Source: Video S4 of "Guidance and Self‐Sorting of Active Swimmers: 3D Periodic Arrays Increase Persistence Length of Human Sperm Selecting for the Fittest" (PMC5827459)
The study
The authors use computer simulations to design a flow-free microfluidic channel filled with regularly spaced pillars, load raw human semen at the inlet, and test how sperm move in and are sorted by arrays of different spacing.

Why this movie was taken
It is one of five experimental movies, one per array spacing, used to track sperm; this one is the 26 × 26 µm array. Live, unstained human sperm were filmed by bright-field microscopy (10× objective) after incubation in the device at 37 °C; the incubation time for this clip is not stated. The regular small circles are the 10 µm diameter pillars in a 50 µm high channel. The thin dark lines are sperm tracks overlaid by software (ImageJ CASA plugin), already drawn in the first frame. Recording was at 10 frames per second; this clip has 37 frames, with a faint clock at the top that seems to read 0 to about 3 s. Scale bar 50 µm.

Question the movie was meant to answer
How do sperm move among the pillars at this spacing, and what paths do they take?

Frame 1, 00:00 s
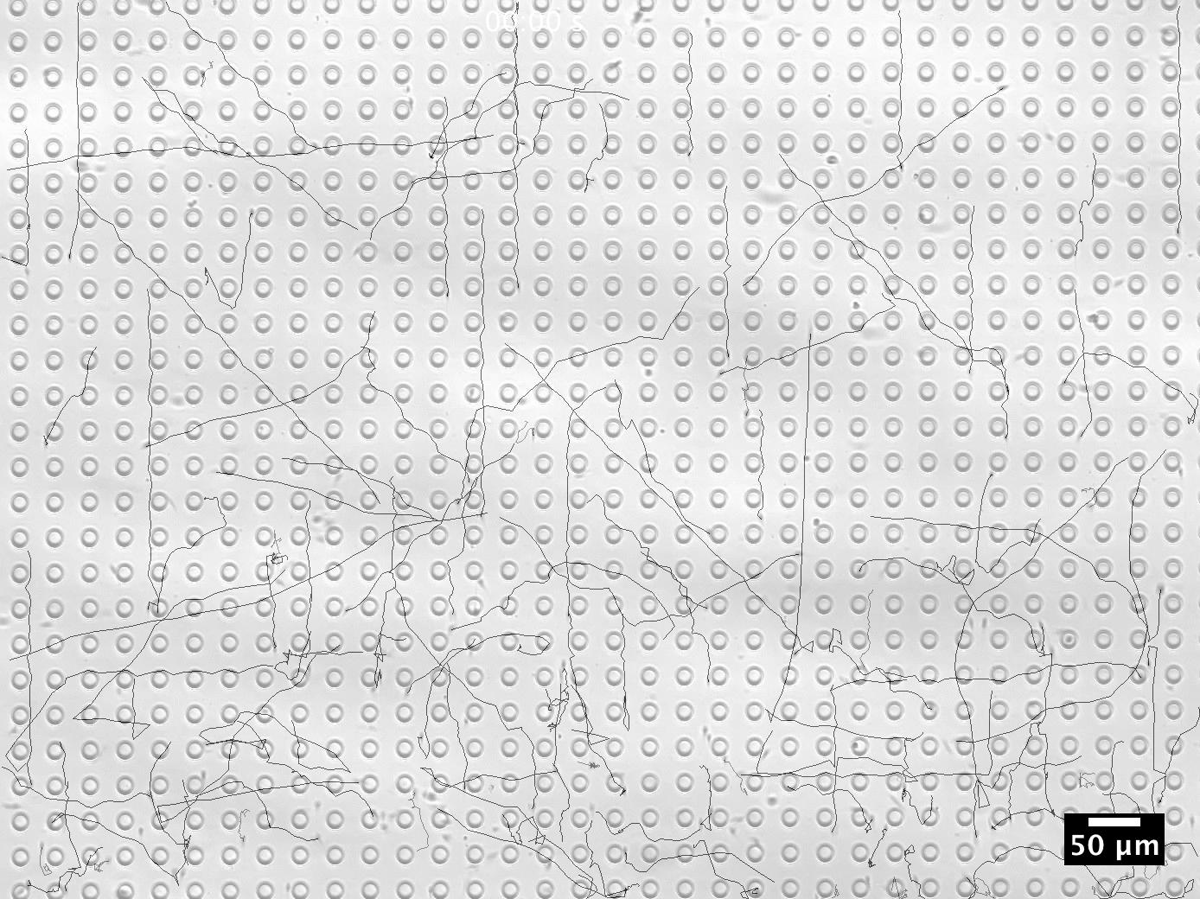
The cells here are live human sperm, each a head of about 5 µm driven by a flagellum roughly 50 µm long, so one cell spans about two pillar intervals. Dynein motors powered by ATP slide the flagellum's microtubules against each other, sending bends toward the tip that push the cell forward while its head swings from side to side. The device imposes no flow, so progress should depend mainly on the cell's own swimming. In other confined systems, sperm follow walls and corners (PMC4876399, bull sperm). The experiment asks whether pillars at this spacing guide, deflect or trap sperm.

Well over a hundred heads are present, crowded toward one end of the field and sparse toward the other, and many climbing-type cells trail a faint tail toward the crowded end. If 26 µm is the centre-to-centre distance, which the spacings in the companion arrays support, the gap between 10 µm pillars is about 16 µm and the drawn scale bar makes lengths about 1.3 times too large. I use the lattice as the ruler. The tracks, already drawn in full, include column-aligned, oblique and row-aligned paths, arcs and tangles.

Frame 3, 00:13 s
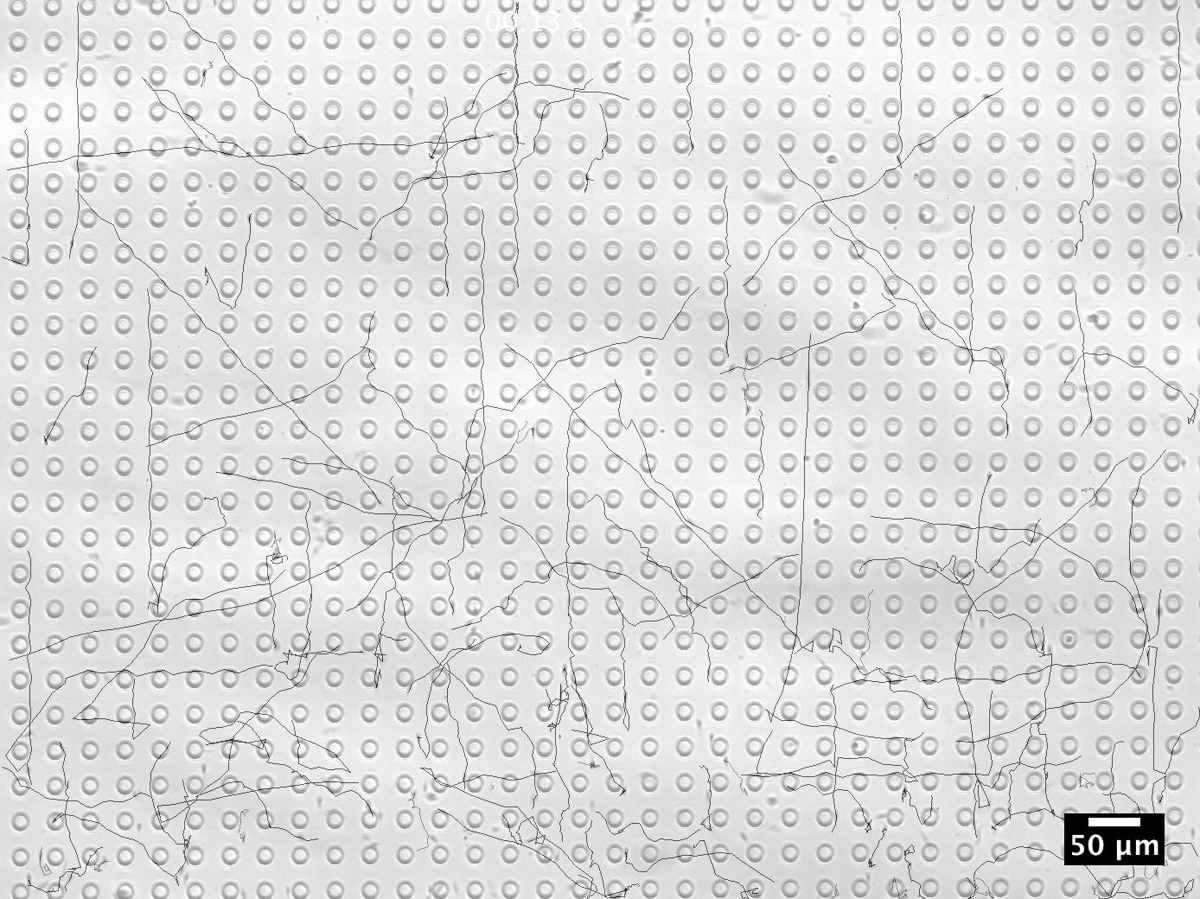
Sperm are already swimming in two very different ways. Several cells climb along pillar columns from the crowded end toward the sparse end, advancing only about 3 µm per 0.1 s frame, or 30 µm/s, with the tail trailing behind. In the same part of the array, one blurred, elongated sperm shoots the opposite way down an open column at about 16 µm per frame, or 165 µm/s, passing a pillar roughly every 0.16 s. That is fast for a human sperm, whose mean speed in low-viscosity medium was about 54 µm/s in another study (PMC4031982), so something may be helping it along, or the true frame interval may be longer than 0.1 s.

The climbers keep their heads only a few micrometres from the pillar sides although the gap is about 16 µm. They therefore have room to swim mid-lane but do not use it, which suggests the pillar wall holds them by steric and hydrodynamic interaction.

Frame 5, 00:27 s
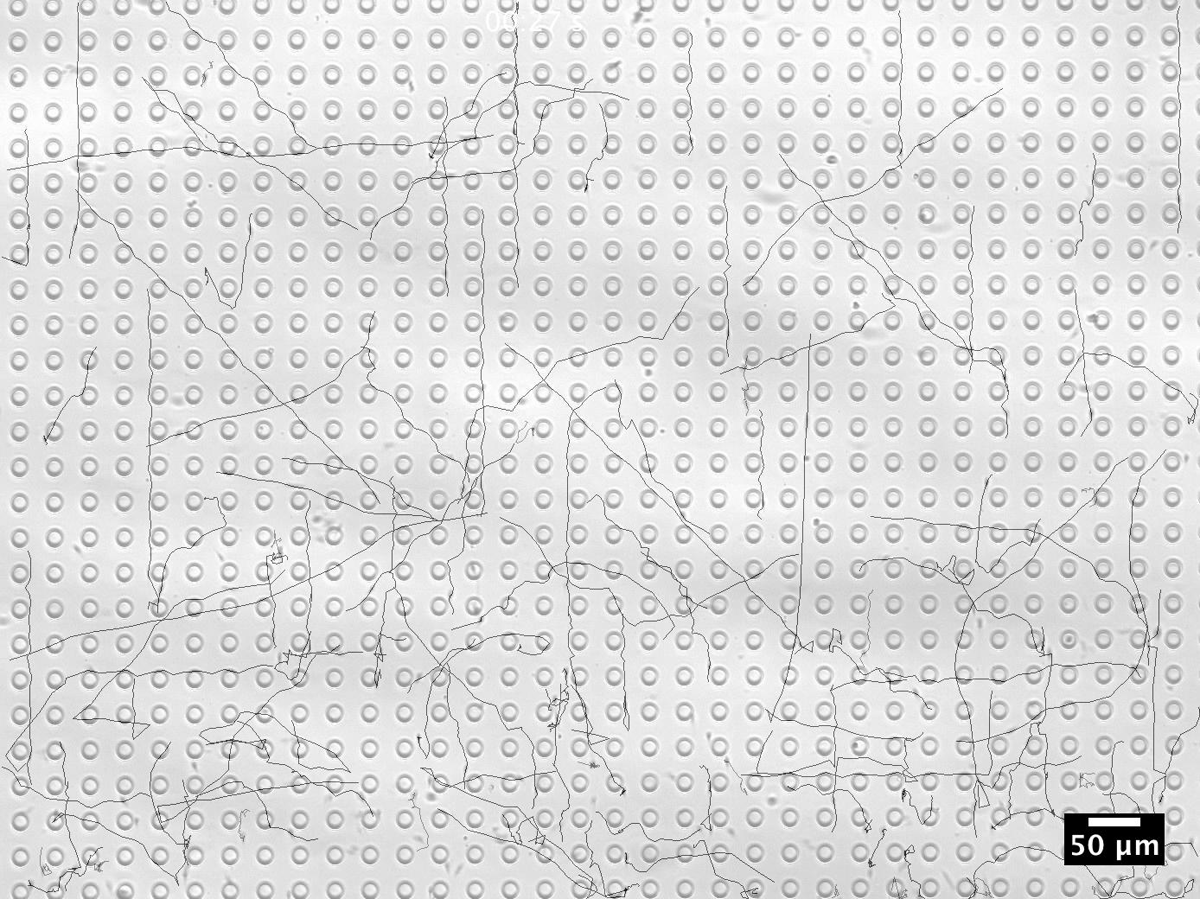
Two sperm now cross the array along neighbouring rows in opposite directions, one at about 100 µm/s and the other at about 80 µm/s. The faster one does not point exactly where it goes: its long axis is turned somewhat toward the sparse end of the array while its path runs along the row. A swimmer that points one way and travels another is probably being carried sideways, as a boat crabs across a current. A weak residual flow toward the crowded end would do this and would also speed the column swimmer going that way and slow the climbers. Uneven hydrostatic pressure between inlet and outlet could drive such a flow even without a pump, but that is a guess.

The overlaid paths match where these cells are swimming, so the tracks belong to this clip. Long paths therefore reflect genuinely fast cells rather than a longer recording.

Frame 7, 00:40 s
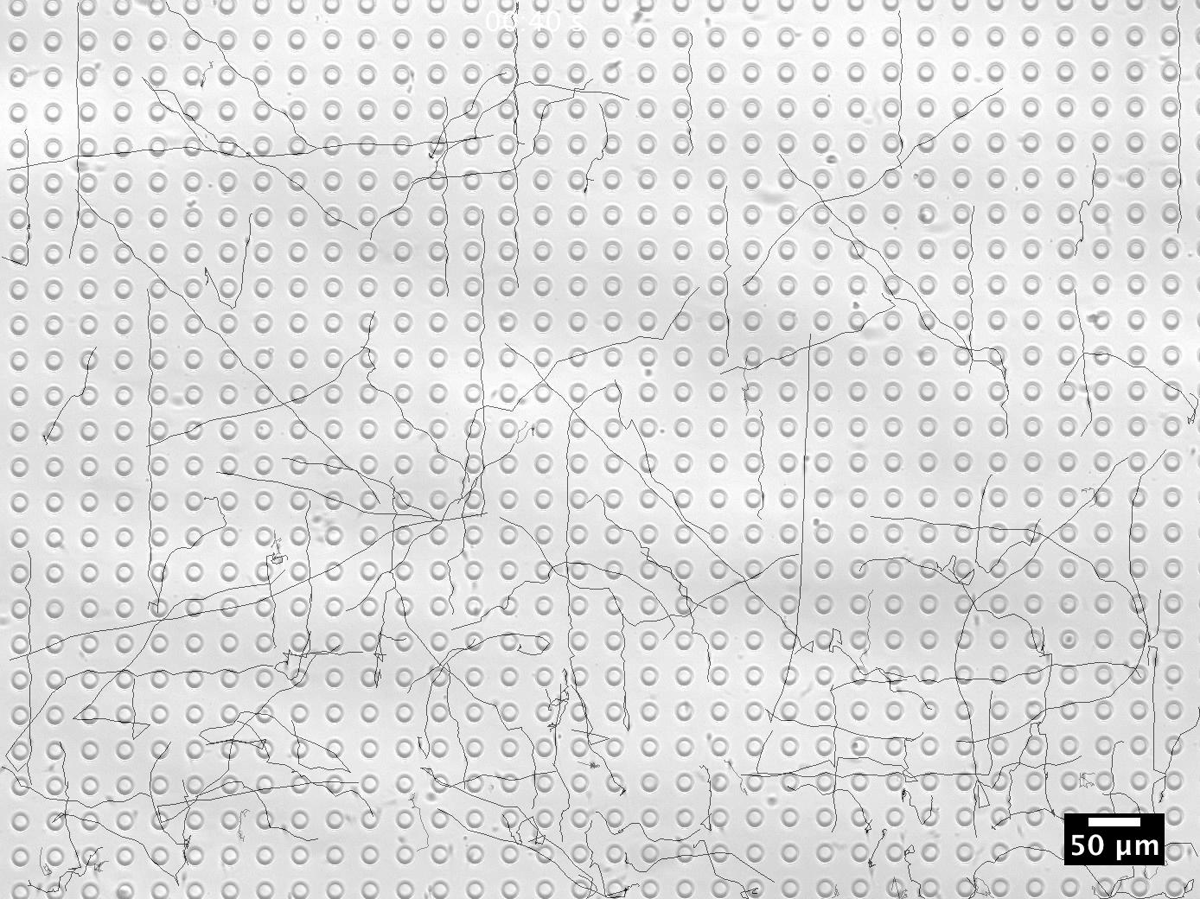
Two sperm that lay almost on top of each other in one gap now separate into two distinct heads, one edging a few micrometres toward the sparse end while the other stays behind. Together they produce one of the compact tangles in the drawn tracks, so this tangle comes from two nearly stationary cells, probably with the software swapping between them, rather than from one thrashing cell. Around them, other sperm climb the columns and faster ones pass obliquely, so the pair is not held by a general blockage.

What holds them is not visible. A tail tip stuck to the surface, or swimming that just balances a weak opposing current, could each keep a live sperm in place. The pale cluster beside a nearby pillar does not move at all and is probably settled or attached material.

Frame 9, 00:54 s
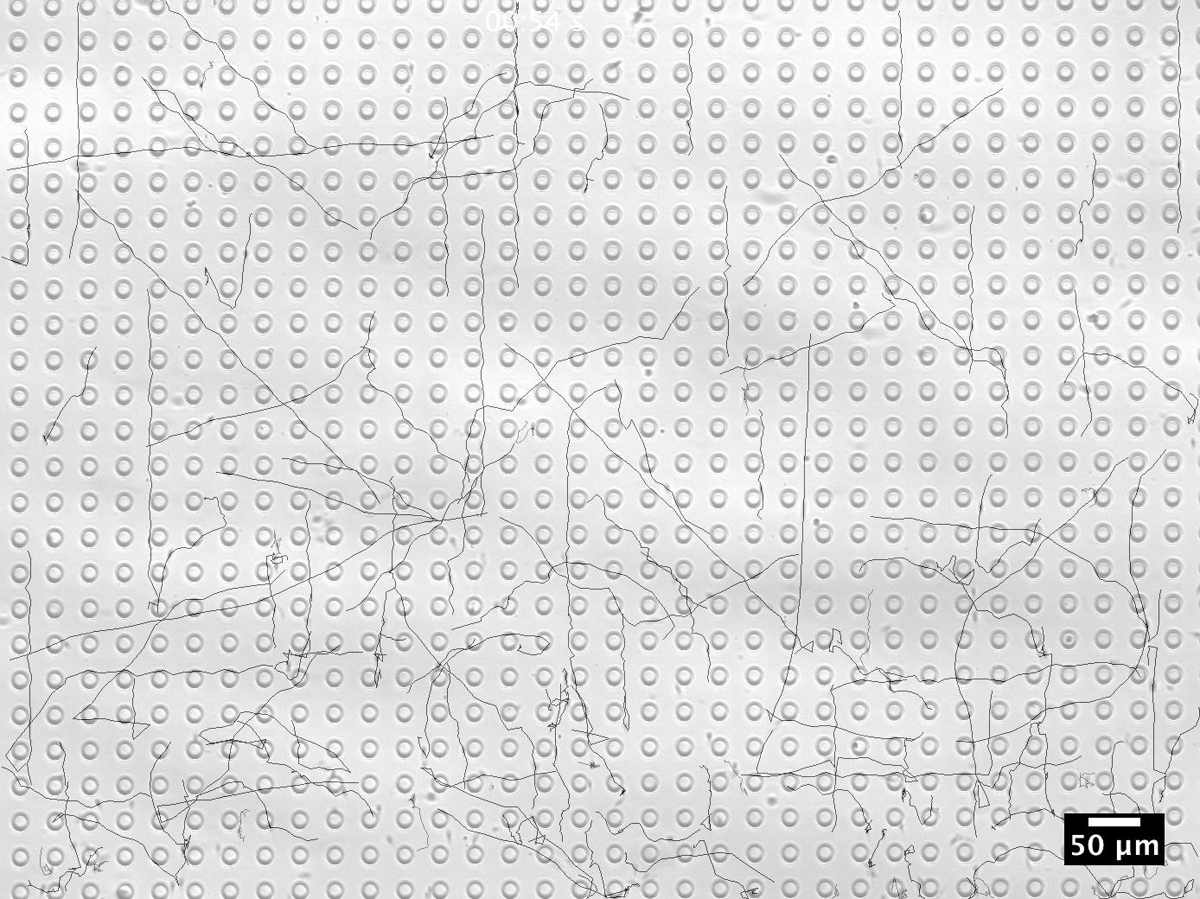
Climbing sperm show how a pillar row can guide a cell. In the sparse half of the array, one sperm moves along a column at about 30 µm/s, its head bulging a few micrometres outward around each pillar and tucking back toward the column axis in the gap before the next. It never crosses to the middle of the open lane. Such a weaving path suggests that each pillar briefly pushes the head or flagellum aside, and that the cell turns back toward the column once past it, as sperm do when they press against a wall.

The pillars are too small to be circled by a 50 µm flagellum but are close enough that the cell meets the next before drifting away. A column may therefore act as a dotted wall. Direct touch by the flagellum is not resolved, so hydrodynamic attraction could also contribute.

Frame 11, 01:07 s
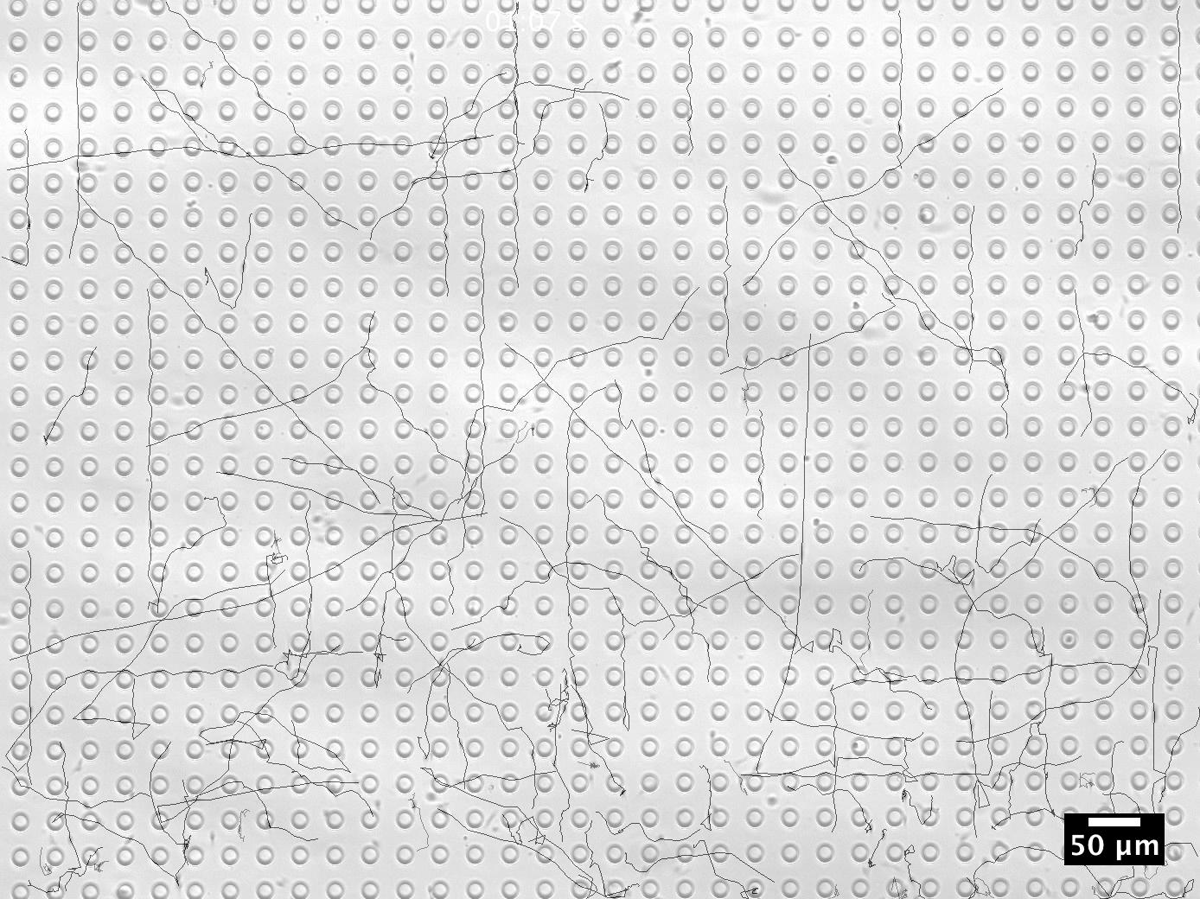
A fast sperm has entered the sparse end of the array and heads obliquely toward the crowded end, covering about 20 µm in 0.1 s, close to 200 µm/s. It appears faint and stretched, partly because it moves during the exposure and perhaps because it swims at another depth from the sharper climbers. A second fast cell starts down a column elsewhere in the sparse half at a similar heading. Both travel the opposite way to the slow climbers.

The contrast between slow cells going one way and fast cells going the other is what a residual current toward the crowded end would produce, since it subtracts from one group and adds to the other. It cannot account for all of the difference, so these are probably also vigorous swimmers, or cells farther from walls where drag is lower and the current faster.

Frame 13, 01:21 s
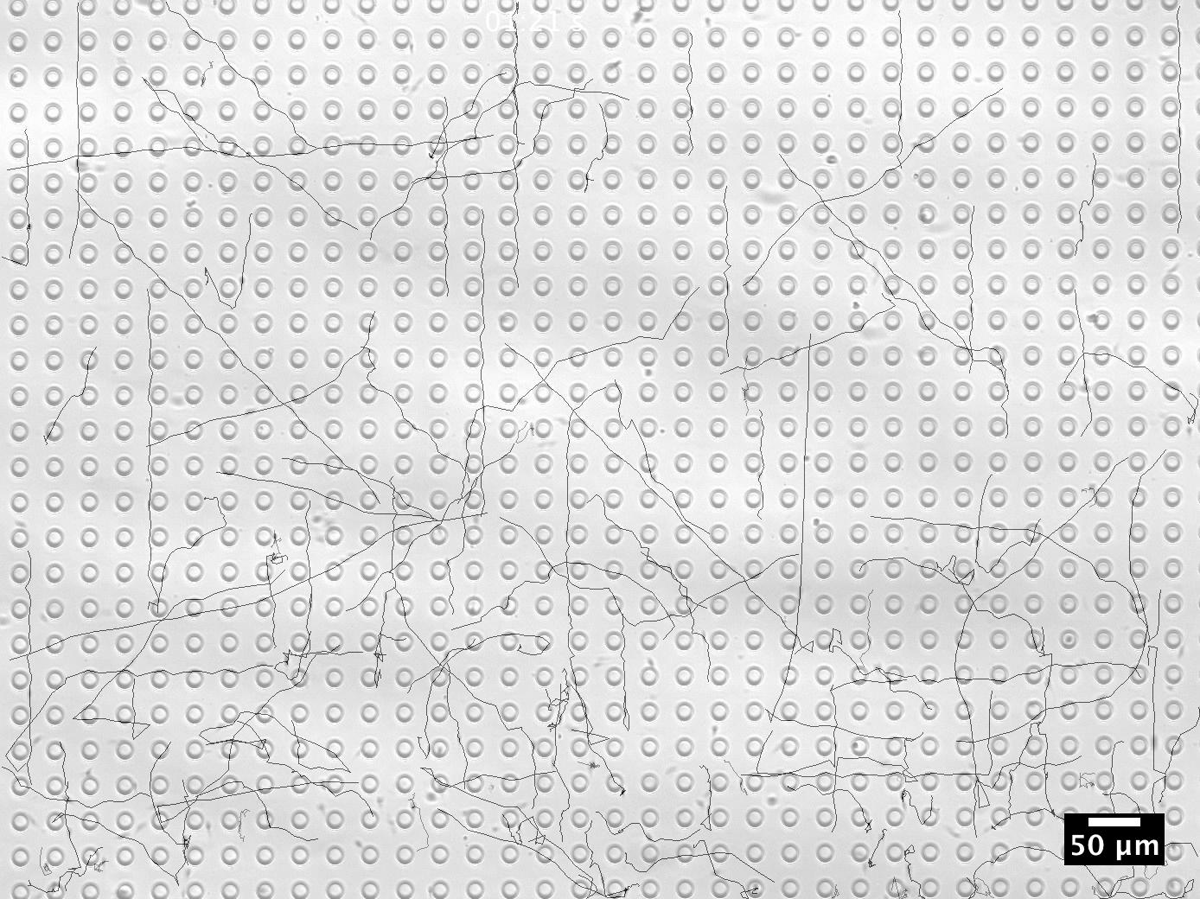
Sperm are using both diagonals of the lattice. A second fast cell enters the sparse end on the other diagonal, close to 45° to the rows, at about 170 µm/s, while the earlier oblique cell keeps going. Neither slows measurably at the pillars.

A slower sperm near the middle of the array responds differently. Having approached on an oblique course, it creeps up to a pillar and begins to turn toward the climbing direction beside it. A collision that lets the flagellum keep pushing while the head is held could rotate the cell in this way, and a current acting on the tail could help swing it upstream. Contact itself cannot be separated from a close pass at this resolution, and a spontaneous turn remains possible.

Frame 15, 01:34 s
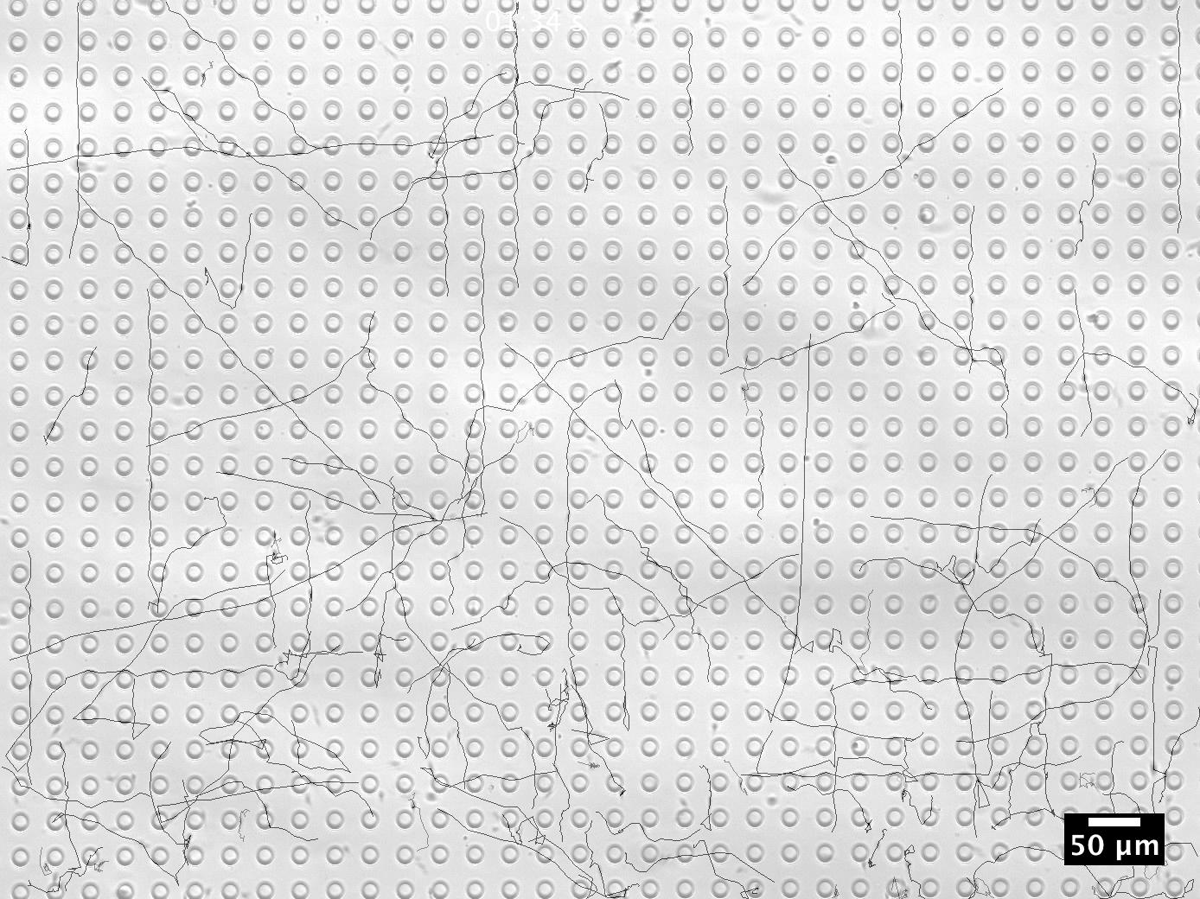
Fast sperm continue along diagonal lanes with little change of heading. With 26 µm between pillar centres, diagonal rows leave only about 8 µm of clear width, against about 16 µm along rows and columns. That is still wider than the head and typically comparable to its side-to-side swing, so a cell could run straight through if its beat is narrow or if it swims where the pillars do not obstruct it. Other headings would soon meet a pillar, so the lattice may favour these lanes by deflecting cells that do not fit them.

The slower sperm that was turning beside a pillar now climbs past it, having changed course by more than a third of a right angle within a few tenths of a second. Fast cells thus cross the array nearly undisturbed while this slow one is redirected next to a post.

